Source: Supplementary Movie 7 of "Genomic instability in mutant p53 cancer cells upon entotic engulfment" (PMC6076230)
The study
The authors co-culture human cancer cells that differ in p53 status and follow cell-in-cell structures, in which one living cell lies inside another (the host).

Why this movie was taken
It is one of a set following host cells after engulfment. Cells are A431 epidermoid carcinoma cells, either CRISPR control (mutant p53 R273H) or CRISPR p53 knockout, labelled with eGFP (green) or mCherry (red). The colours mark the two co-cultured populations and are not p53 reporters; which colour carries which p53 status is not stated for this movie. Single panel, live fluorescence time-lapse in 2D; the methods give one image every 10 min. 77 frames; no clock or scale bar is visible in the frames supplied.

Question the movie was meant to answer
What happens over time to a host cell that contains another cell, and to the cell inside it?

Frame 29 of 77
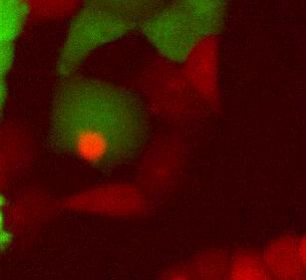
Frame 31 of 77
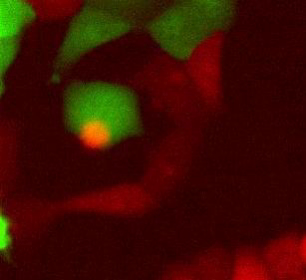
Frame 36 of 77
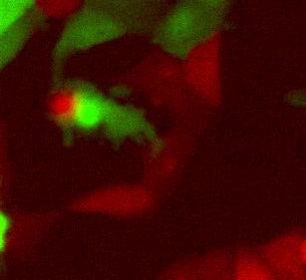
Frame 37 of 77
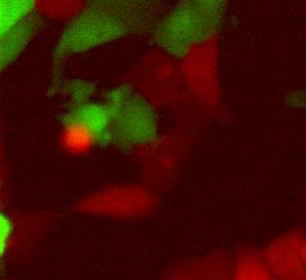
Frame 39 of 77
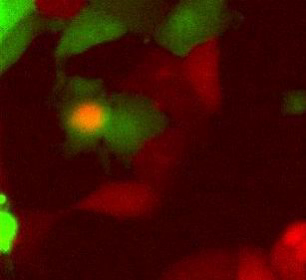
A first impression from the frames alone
Host appears to push the inner cell partly out during mitosis, then take it back as it respreads. Seen: as the host rounds, the mCherry body protrudes past its border with no detectable eGFP on its outer side (29-35). At 36 it swings more than its own diameter and has very little eGFP overlap. At 37 it lies beside the compact lobe, by 39 it is strongly overlapped by eGFP, and by 42-45 host cytoplasm surrounds it. Inference: cortical stiffening and loss of spread cytoplasm may extrude or nearly expose an entotic vacuole, and respreading may re-wrap it. Host mitosis would then be a reversible opening checkpoint rather than only a division that the inner cell obstructs. A vacuole covered by host cortex too thin to see, or a cell lying on top throughout, would look similar.

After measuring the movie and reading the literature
Inner cell bulges off its dividing host cell
In one host cancer cell of the three filmed dividing with a cell inside, the inner cell jutted past the host's visible edge during rounding and overlapped it again as the host flattened; whether it truly came out and went back in, or simply lay on or against the host, cannot be told from a flat image.

No test in these data can show whether a vacuole opened: there is no depth, membrane label or dye. What can be settled is the geometry of one cell.

Movie 7 follows a green host A431 cell carrying a round red cell. From about frame 31 the red body extends past the rounding host's visible edge, by 17-28% of its diameter at frames 32-35 under a strict contour and by half at frame 36. It swings 36 pixels and then 34 back, more than its own width, while going out of focus. By frames 38-39 it lies wholly over host fluorescence again. The first reader's observation stands, starting slightly later than stated. It is 1 of 4 host roundings measured; the three in Movies 8 and 9 kept the inner cell inside the strict contour, though glare and neighbours make those measurements weaker.

The meaning is less certain. An enclosed cell should leave a dark hole in a flat host's fluorescence, and it does in Movies 8 and 9. In Movie 7 a hole is present at frame 1 but has filled by frame 7, some twenty frames before rounding; it returns from about frame 48 and deepens until the red cell moves out sideways at frames 55-62 and spreads beside the host. I therefore favour a shallow or partly enclosed cell, left jutting out when the host's cytoplasm withdrew, at about even odds.

Several measurements go against that. The early and late holes show the body was embedded to some depth. The early filling coincides with slight blurring, although the hole is also missing in sharp later frames. Engulfed cells in Movies 8 and 9 lose their holes while the host is round, even though phase contrast places the cells inside. The green display is clipped near zero, so an intact vacuole under a stretched, invisible rim is a serious rival.

The paper prints this sequence in Fig. 3c with the red cell at the host's edge, and reads it as a division disrupted by an internal cell. The passages read do not mention extrusion and return, nor this cell's exit. The nearest paper opened, on Pals1-mutant progenitors, reports expulsion of inner cells during host mitosis in about 19% of structures. A mitotic host losing hold of an inner cell is thus known. What is left is an out-and-back appearance in one cell, with its mechanism untested, and a caution that enclosure of this example at the time of division is not demonstrated.

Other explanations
1. Intact vacuole pushed to the cortex under a rim too thin to see: about 30%. FOR: Movies 8 and 9 show off-centre displacement with only a faint outer rim (Movie 9 f8: 21-36 on the outer side against about 219; Movie 8 f11: 19-27 against about 198), and their voids return within 1-2 frames. Clipped green would hide such a rim. AGAINST: 17-50% of a diameter lies outside even the 15% contour at f32-37 in Movie 7, 0 of 3 comparison roundings do so, and the rim is at zero display level.
2. Genuine temporary opening of the vacuole at mitosis, then re-engulfment (the first reader's reading): about 10%. FOR: void before, protrusion during, void after. AGAINST: not repeated in the other 3 roundings; the void was lost long before mitosis and returned only some 10 frames after overlap; it runs into final exit; opening and closing were never observed.
3. Red cell never enclosed, or something else: about 10%. FOR: no void at f7-41. AGAINST: voids at f1 and f48-55, and the authors score it as cell-in-cell.
Bleed-through of red into green is unlikely: parts of the body outside the host read about 0-7 in green.

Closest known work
Nearest, PMC9816111 (opened): Pals1-mutant cortical progenitors, time-lapse with a membrane reporter. Of inner cells associated with mitotic hosts, 57% persist and about 19% are expelled, at any point in the mitotic cycle; engulfment, retention and release are called dynamic. Same: an inner cell leaving a mitotic host, with disturbed cytokinesis. Differs: brain explants; the passages read do not describe partial exit and then re-enclosure of the same cell. Left as new: only that out-and-back appearance, in one cell, unproven.
PMC6076230 (source, opened): escape, failed host division, release after a failed division.
PMC7563411 (opened): review; inner cells can escape alive, and entosis perturbs host cytokinesis.
PMC5505699 (opened): mitosis drives entosis, but there the mitotic cell is the inner one.
PMC4696517 (abstract only): mitotic cells push out of confinement and daughters return; a mechanical analogy only.

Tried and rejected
Loss of the eGFP void as proof that the body is outside: rejected, because Movies 8 and 9 lose it too during rounding. Protrusion distances for Movie 8 f11 (all contours) and Movie 9 f8-10 (upper contours) discarded, since the contour took in neighbours or a distorted host; only the 15% inside fractions and pictures are used there, so the comparison is weaker than the Movie 7 measurement. Fig. 3c times were not matched to frames: printed times and frame counts do not fit a single interval. Two literature searches returned no relevant entosis papers. Not run: protrusion in Movie 8 f42-43, and frame-by-frame scoring of Movies 1 and 4.

